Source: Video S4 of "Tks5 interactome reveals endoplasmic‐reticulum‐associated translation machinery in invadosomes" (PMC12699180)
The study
The authors identify proteins associated with the scaffold Tks5 in invadosomes, actin-based structures that cells use to degrade and invade extracellular matrix, and test what protein translation and the endoplasmic reticulum (ER) do in them.

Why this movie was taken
To follow invadosome rosettes and the ER when translation is blocked. Mouse NIH-3T3-Src fibroblasts express lifeact-mRuby (red, F-actin) and KDEL-GFP (white, ER). Cycloheximide (35 µM), a translation inhibitor, is added at 60 min according to the figure legend. Live spinning-disk imaging on glass-bottom dishes at 37 °C; one panel, a small cropped field with both colours overlaid. The methods give one image every 2 min for 4 h, but the file has 232 frames, so the interval here is uncertain. No clock or scale bar is visible in the first and last frames.

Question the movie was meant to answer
Do the actin structures and the ER signal near them change over time with cycloheximide treatment, and if so how?

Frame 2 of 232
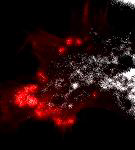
This Src-transformed fibroblast is building invadosomes along the edge of a protrusion. In such cells, active Src phosphorylates Tks5, which helps recruit Arp2/3-driven actin polymerisation; single dots can cluster and expand into rosettes, where membrane-bound and secreted proteases digest matrix. Their actin turns over within minutes, so a rosette lasts only while assembly keeps pace with disassembly.

Lifeact-mRuby shows several stages or forms at once: isolated puncta, a large curved cluster that is probably a rosette, and a neighbouring chain of patches along the margin. Fainter F-actin fills the thin cytoplasm between them. KDEL-GFP marks the ER lumen, densest toward the thick cell body and thinning into a broken network that reaches the inner side of the actin clusters. Some ER signal seems to overlap the large cluster, but at this resolution that shows proximity, not contact, and the grain may be noise.

The ER makes membrane and secreted proteins, so ER near rosettes could supply them locally. Cycloheximide stalls ribosome elongation and tests whether continued synthesis is needed. By the legend's timing, this frame precedes the drug and is the baseline: invadosomes assembled, ER extended toward them. Matrix degradation and translation itself are not reported here.

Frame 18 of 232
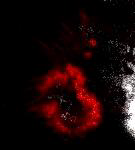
The cell has taken apart its first invadosome clusters and built a much larger rosette among their remnants, before the drug is due by the legend. The clusters first break into smaller patches and F-actin fades. Patches then line up as a faint ring around sparse KDEL-GFP, which widens quickly and finally thickens and brightens, leaving a gap on its outer side. A focus change could add to the fading, but the rearrangement into a ring is real. In other Src-transformed cells, rosettes widen as actin assembles at the outer rim and disassembles inside [PMC3857171]; that probably happens here, with material perhaps recycled from the old clusters. Two isolated dots remain outside the ring.

The ER does not simply follow the actin. KDEL-GFP reached the cell-body side of the young ring, but its dense part has since withdrawn, leaving a sparsely labelled gap. Weak signal persists inside the ring and along its rim, so some ER may remain there. ER retraction, cell-body movement or crowding by actin could explain this. Both markers also drop several-fold in frame 16 and recover in the next, an imaging disturbance well before any drug, and part of the ER step back falls across it.

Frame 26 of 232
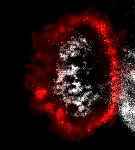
The rosette is still expanding, and the ER now fills much of its interior. The actin ring first rounds up and closes its outer gap, then elongates along the cell body and advances toward it. On the way it opens briefly near the remaining isolated dot and re-forms beyond it, so the dot was probably absorbed. Its rim is now narrow and bright on the cell-body side but diffuse and patchy on the outer side, suggesting that actin assembly and loss are unevenly balanced around the ring.

KDEL-GFP inside grows from a small cluster into a bright, broken network, mostly separated from the rim by an ER-poor band. Part of this growth may be enclosure of an ER patch that lay beside the dot; tubules extending over the ventral ring, or ER settling into focus, could add more. Dense cell-body ER now borders the advancing rim, closing the earlier gap. By the legend this still precedes cycloheximide, so it shows untreated behaviour.

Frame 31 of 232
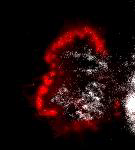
The rosette has reversed its polarity: its strong rim now lies on the outer side, and the rim facing the cell body has almost vanished. The cell-body rim first breaks midway. Its lower arc pushes on into the dense ER, overlapping KDEL-GFP, then collapses quickly to two faint spots. Meanwhile the outer band, at first broad and dim, draws inward and condenses through separate puncta into a narrow, bright rim. Disassembly probably frees actin and Arp2/3 that new sites can reuse, though a focus shift may exaggerate the late, sudden change.

The ER inside outlasts the lost rim. It reaches the break, and sparse KDEL-GFP now bridges toward the cell body, so the actin wall may have limited ER continuity, or ER may simply be easier to detect there.

At 2 min per frame, cycloheximide would arrive about now; with a shorter interval, later. The break began beforehand, so the drug did not start it.

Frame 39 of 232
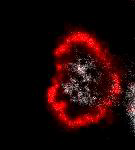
The rosette rebuilds its cell-body rim and becomes a nearly complete ring again, so its reversed polarity was one swing of a repeating cycle. The outer rim first clumps into thick patches, then loosens into a broad, dim F-actin sheet. Meanwhile one bright arm grows along the cell-body side and hooks toward the ER bridge, while a spot across the bridge elongates to meet it. The ring then closes quickly and the outer sheet gives way to a narrow rim, which is already thinning midway. Local Arp2/3 assembly probably draws on actin freed elsewhere.

The ER stays inside throughout. It empties one end of the rosette and gathers into a strand continuous with the cell body, then spreads back. The bridge becomes sparse as the rim closes, supporting some actin restriction, but KDEL-GFP still overlaps the rim, so the barrier looks incomplete.

At 2 min per frame, cycloheximide would now have been present for about 16 min; at half that interval, it is not yet added. If it is present, rebuilding can still run on existing protein.

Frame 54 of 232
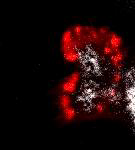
The rosette runs through its break-and-rebuild cycle twice more, showing that its actin machinery still assembles rapidly. The cell-body rim first strengthens while the outer side spreads into a dim F-actin sheet; then that rim breaks and the structure contracts into thick patches. A compact ring and a separate arc form from this remnant, merge into one elongated rosette and widen again, before the latest break leaves outer clusters and faint spots near the cell body. Renewed Arp2/3 assembly, fed by recycled actin, probably drives each rebuild.

KDEL-GFP follows the cycle: it forms a broad bridge to the cell body when the rim breaks, thins as the compact ring forms, then returns as two masses inside. The cell-body ER dims by about half in the same few frames while F-actin stays bright, so a focus or intensity change accounts for part of that thinning. A partial bridge now accompanies the new break, which fits actin restricting ER without strengthening the case much.

At 2 min per frame, cycloheximide has been present for about 46 min, and cycling evidently tolerates it; at about 1 min, it is still absent.

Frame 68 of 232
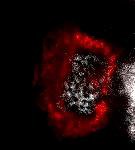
The rosette completes another break-and-rebuild and begins the next, with no clear loss of actin assembly. The outer clusters first condense into two arcs open toward the cell body. These quickly fade into a dim sheet while two arms and an isolated spot assemble opposite, then join into a closed ring. The ring next breaks on both sides, a chain of patches bridges the cell-body break for a single frame and is lost again, and the outer side spreads into a broad F-actin sheet; a thin strand now nearly reseals the cell-body rim. Arp2/3 assembly probably shifts between sides as actin is recycled.

KDEL-GFP broadly bridges to the cell body during the first break, but thins before the rim closes and only sparsely crosses the later, wider gap. This weakens the idea that the actin wall alone restricts ER. Inside, ER gathers at one end, then spreads again as a network.

At 2 min per frame, cycloheximide has been present for about 74 min; at about 1 min, for under 10. In that case, the brief dimming of both signals in frame 59 fell near drug addition, so a focus disturbance is possible.

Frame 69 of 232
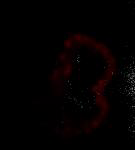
The rosette has resealed its cell-body rim, joining the thin strand to the lower arm in a continuous F-actin wall that bends inward at the former gap. The broad outer sheet has given way to a few patches, and the lower outer side is very faint, so the ring may still be open there. This fits the earlier cycle, with Arp2/3 assembly probably shifting back toward the cell body.

Lifeact-mRuby and KDEL-GFP both drop several-fold in a single frame, even in the dense cell-body ER. Translation block would not remove existing protein that fast, so this is most likely an imaging disturbance, and the sparse ER inside the ring cannot be read as ER loss. Both markers dipped together earlier too, in frame 16, before any drug, and in frame 59, so a dip by itself does not mark drug addition. The rosette changes no more across this frame than between ordinary neighbouring frames, which gives no sign of a pause. A companion movie of these cells has 241 frames, as 4 h at 1 min per frame would give, so about 1 min is the likelier interval; addition would then fall near frame 60, but that remains a guess.

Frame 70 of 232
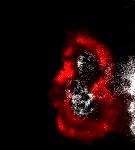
The rosette keeps its outline but shifts its F-actin toward the outer side. A thick outer cluster strengthens and the faint lower outer border is now visible as a dim rim, so the possible opening there may only have been too dim to detect. On the cell-body side, the once-continuous wall thins above the inward bend, while its lower arm fades from a sharp arc to diffuse F-actin. This resembles the start of another swing, probably through uneven Arp2/3 assembly and actin turnover, although refocusing could redistribute some brightness.

Both lifeact-mRuby and KDEL-GFP recover within one frame, confirming that the dimming was an imaging disturbance rather than protein loss. The ER had persisted inside: a dense network occupies the lower end, with a sparser strand above. Scattered ER signal overlaps the thinned wall, but no broad bridge has formed. If cycloheximide was added during the disturbance, it has caused no immediate collapse; that timing remains a guess.

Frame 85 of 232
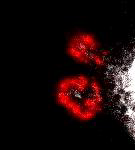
The rosette splits into two smaller ones, and its remodelling slows sharply as it does. Its long sides break quickly, leaving an upper arc, a middle cluster and a lower U of F-actin. The arc soon closes into a compact ring, while the middle cluster lengthens and joins the U more slowly to form a second ring with a notch facing the cell body; earlier splits re-fused, this one does not. Before frame 70 F-actin in neighbouring frames overlapped by only about 36%; from frame 73 the overlap is about 76%, and frames eight apart match as well as neighbours did before. Fission is ordinary behaviour in Src-transformed fibroblasts, probably driven by polarised myosin II contraction [PMC5765046], and an elongated rosette also splits in the companion movie, whose caption names no drug, although its daughters stay open rings.

The dense internal KDEL-GFP network shrinks while the lower structure is open and almost disappears before it closes, leaving specks and one small bright spot. Cell-body ER stays bright, extends closer and also steadies, favouring retraction or refocusing over general marker loss.

At about 1 min per frame the slowing comes some 10 to 15 min after cycloheximide, at 2 min about 80 min after. A drug effect, the compact shape or a change in frame interval could each contribute; the split itself needs no drug.

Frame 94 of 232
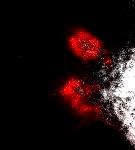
The two daughter rosettes now behave independently: the lower one opens, rebuilds a small ring and loses it again, while the upper one holds together. The lower ring's cell-body rim breaks quickly, leaving one small F-actin spot. The rest contracts into an outer hook that curls shut as a much smaller ring around a dim centre near frame 92, with a tail beside it, and then closes down to a bright cluster with a dimmer tail. Its F-actin area falls by about a third overall, so disassembly has outpaced Arp2/3-driven assembly there even though a ring could still form. Faint thin F-actin spikes extend outward, perhaps filopodia or retraction fibres left as the margin pulls back. Over the same interval, the upper rosette becomes a more even, compact oval with a small, poorly defined centre, so the cell has not generally lost actin assembly.

KDEL-GFP enters the lower break as a narrow strand, and dense cell-body ER then spreads toward both structures. This shows the earlier ER withdrawal was at least partly reversible, though little ER refills the interior; cell-body movement could contribute.

The lower rosette has not recovered its former size, but earlier breaks looked similar, so a cycloheximide effect remains unproven.

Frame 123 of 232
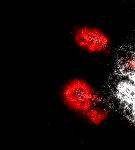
The lower rosette recovers: its actin machinery rebuilds the collapsed remnant into a compact disc with only a small, dim centre. F-actin first condenses into a narrow cluster, then spreads toward the cell body, leaving an outer notch that gradually fills. One satellite patch persists beside it. Arp2/3-driven assembly therefore still works, answering the doubt left by the previous collapse.

The behaviour has changed, however. The upper rosette briefly opens into a C, then closes again into a filled oval, and neither daughter widens into the broad, ER-containing ring seen earlier. Assembly probably continues in place without sustained outward expansion.

A third F-actin spot shifts toward the cell body and ends among the ER. The dense KDEL-GFP front finally recedes, leaving a sparse trail toward the lower rosette; the weak grain over the actin may be noise. Cell-body retraction could explain both shifts.

If cycloheximide entered at the dimming, this is about 45–55 min later; at 2 min per frame, about 3 h. Limited protein resupply could restrict expansion, but so could margin retraction.

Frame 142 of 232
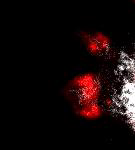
The cell trades one invadosome for another: the lower disc disassembles while its satellite grows into a new curved cluster. The disc opens toward the cell body and shrinks to a small patch as the satellite brightens. F-actin then extends from the satellite as a chain of patches and quickly broadens into a C open outward, with a faint sheet across the opening. New Arp2/3-driven assembly probably reuses released actin. The C spans no more than the disc and satellite did before, so this is replacement in place rather than renewed outward expansion. The upper rosette stays oval at first, then shrinks to a dim, spotted remnant with an outward tail.

KDEL-GFP advances as the disc breaks and a sparse strand reaches its former site; the dense front then recedes, leaving specks in the C that may include noise.

Both signals dim again near frame 129 and recover within about two frames, one more imaging disturbance like those before it. If the file spans 4 h, cycloheximide has been present for about 85 min; at 2 min per frame, about 3.7 h. Either way, assembly persists.

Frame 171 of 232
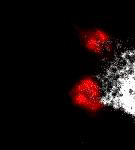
Both rosettes still rebuild, but neither expands: they cycle as compact structures. In the lower one, F-actin quickly fills the outward-facing C, then forms a small ring with a dim centre. The ring becomes patchy and shrinks more slowly to a dim, bent band of about half its area, before refilling into a bright, rounded disc. The upper remnant condenses to a spot, grows into an outward-facing crescent, closes into a disc and is now lobed. It is largest while the lower one is smallest, so the two may draw on shared actin, though a single exchange cannot show that. Arp2/3-driven assembly on existing, recycled protein probably suffices for this.

KDEL-GFP collects in both outer notches and fades as actin fills them. These clusters are denser than the grain elsewhere, so some ER was probably trapped there, then displaced or lost from focus. Cell-body ER meanwhile advances, and a tongue now meets the lower disc's inner edge.

If the file spans 4 h, cycloheximide has been present for nearly 2 h. Reduced size fits limited protein supply, but margin retraction remains an alternative.

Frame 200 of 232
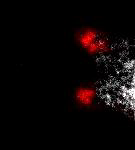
The lower rosette is now losing more F-actin than it rebuilds. It first opens into a compact ring around a dim centre, which quickly breaks into a three-lobed remnant. A smaller disc refills, breaks into patches and condenses to a small cluster, so each rebuild in this interval is smaller. The upper rosette varies without the same decline: it rounds up, elongates toward the cell body, gains and loses a satellite spot, and ends as two lobes. Arp2/3-driven assembly therefore probably persists, but with less actin or fewer sites in the lower structure.

The dense KDEL-GFP mass behind them loosens into a coarse network that spreads between the rosettes, while its front still reaches near the lower cluster. Its brightness falls and recovers more than once on the way, and was still high a few frames ago, so the present sparse patches probably include a passing dip and are not clear ER loss. Cell-body retreat, focus fluctuation, bleaching or reduced marker synthesis could each contribute to the downward trend.

If the file spans 4 h, cycloheximide has been present for nearly 2.5 h. Shrinkage fits limited protein supply, but earlier collapses recovered.

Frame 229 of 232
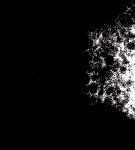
The cell has now lost both rosettes, the first time in the frames described that no clear invadosome remains. The upper rosette sheds a satellite toward the cell body, then breaks into patches; the lower one narrows to a band, then faint streaks with outward spikes. Both then fade almost together over about ten frames, the upper slightly later. Disassembly has evidently outpaced Arp2/3-driven rebuilding at both sites.

Meanwhile the ER advances. The KDEL-GFP network fills the margin between the rosettes, reaches the inner part of their former sites and holds for many frames about half again brighter than at the start of this interval; the extra brightness of the last two frames may be a fluctuation. The sustained gain argues against bleaching or reduced marker synthesis as the main cause of the earlier thinning. Actin loss may free space for ER, but a focus shift away from the ventral surface could exaggerate both changes.

If the file spans 4 h, cycloheximide has been present for nearly 3 h. Depletion of short-lived invadosome proteins could explain such delayed loss. Rosettes in untreated Src-transformed fibroblasts also end on this scale, lasting a median of 204 min when assembled de novo [PMC5765046], and a rosette in a companion movie with no named drug likewise opens, loses its ER, fills in and dwindles to spots. This loss therefore cannot prove a drug effect, and too few frames remain to test recovery.

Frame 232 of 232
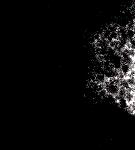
The cell assembles no new invadosome before the movie ends: no lifeact-mRuby ring, patch or spot returns at either former rosette site, only a trace tint among the ER. Three frames are too few to call the loss permanent.

The ER stays in the margin and remodels from frame to frame around dark gaps, some of which may be organelles or vacuoles. Its front holds, and KDEL-GFP falls back close to its level before the last brief brightening, so that peak was probably a focus or intensity fluctuation while the slower gain before it remains.

Across the movie, broad, fast-remodelling rosettes give way to compact, slower ones and then disappear, while ER remains. If the file spans 4 h, cycloheximide has been present for about 3 h, so gradual depletion of short-lived invadosome proteins is plausible. Normal turnover is a real alternative, because single rosettes of these cells also collapse in the companion movies, whose captions name no drug, while others there persist; margin retraction and focus drift remain possible too.

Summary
Src-transformed fibroblasts build invadosomes by assembling branched F-actin on Tks5-based sites. A rosette persists only while assembly matches disassembly, and nearby ER could supply membrane and secreted proteins. Times here assume that the file spans 4 h at a constant interval (about 1 min per frame, drug near frame 58); a companion movie of 241 frames fits this. At 2 min per frame, the drug arrives near frame 31.

This cell replaced scattered clusters with one large rosette by frame 18 (about 19 min). The rosette repeatedly broke and rebuilt, its strong rim alternating between the outer and cell-body sides, while KDEL-GFP filled much of its interior. It was still broad at frame 70 (about 72 min). Over the next few frames its remodelling slowed several-fold, and by frame 85 (about 88 min) it had split in two and most internal ER had gone. The daughters collapsed and refilled as compact structures without expanding again. Both were lost by frame 229 (about 237 min). ER remained and spread toward their former sites.

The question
The movie answers this partly. Both structures clearly change: the broad, ER-containing rosette (frames 39 and 70) slows and splits by frame 85, its daughters stay compact (frames 94–200), and no clear invadosome remains in frames 229–232. KDEL-GFP leaves the rosette interior around frame 85, returns only sparsely (frame 142), and finally occupies the margin without actin structures.

The movie cannot show that cycloheximide caused this. The slowing comes 10 to 15 min after the drug at 1 min per frame, or about 80 min after at 2 min; the final loss is much later. Fission is normal in these cells, and rosettes assembled de novo last a median of 204 min without drug [PMC5765046]. In the companion movies, whose captions name no drug, one rosette also splits, and another loses its ER, becomes compact and dwindles, while others persist as broad, ER-containing rings for all 241 frames. Depletion of short-lived proteins would fit the loss here, but so would ordinary turnover; the interval is uncertain, only one site is shown, and margin retraction or focus drift could contribute.

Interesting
1. The strong rim swings between sides (frames 26–70), one side often dimming as the other forms. The two sides may compete for a limited pool of actin or Arp2/3. The swings are clear; competition is a guess. Photoactivating actin on one side would test transfer, and partial Arp2/3 inhibition should alter the cycle.

2. ER often bridges to the cell body when the inner rim breaks and thins as it closes, so dense actin may restrict ER. Confidence is low: the bridge sometimes thinned before closure, cell-body ER dimmed in some of the same frames, and ER overlaps the rim. Volume imaging with a membrane ER marker, plus local actin disruption, would test this.

3. Rosettes lose fast remodelling and expansion at frames 70–85, long before they lose the ability to rebuild. F-actin overlap between neighbouring frames rises from about 36% to 76%, and the ER network steadies too. Expansion may need more protein supply, ER or spread margin than assembly does, though compact shapes or a changed frame interval could add to the effect. The companion movies show no such step. Time-stamped vehicle controls, drug washout and a membrane marker to track retraction, across many cells, would separate these.

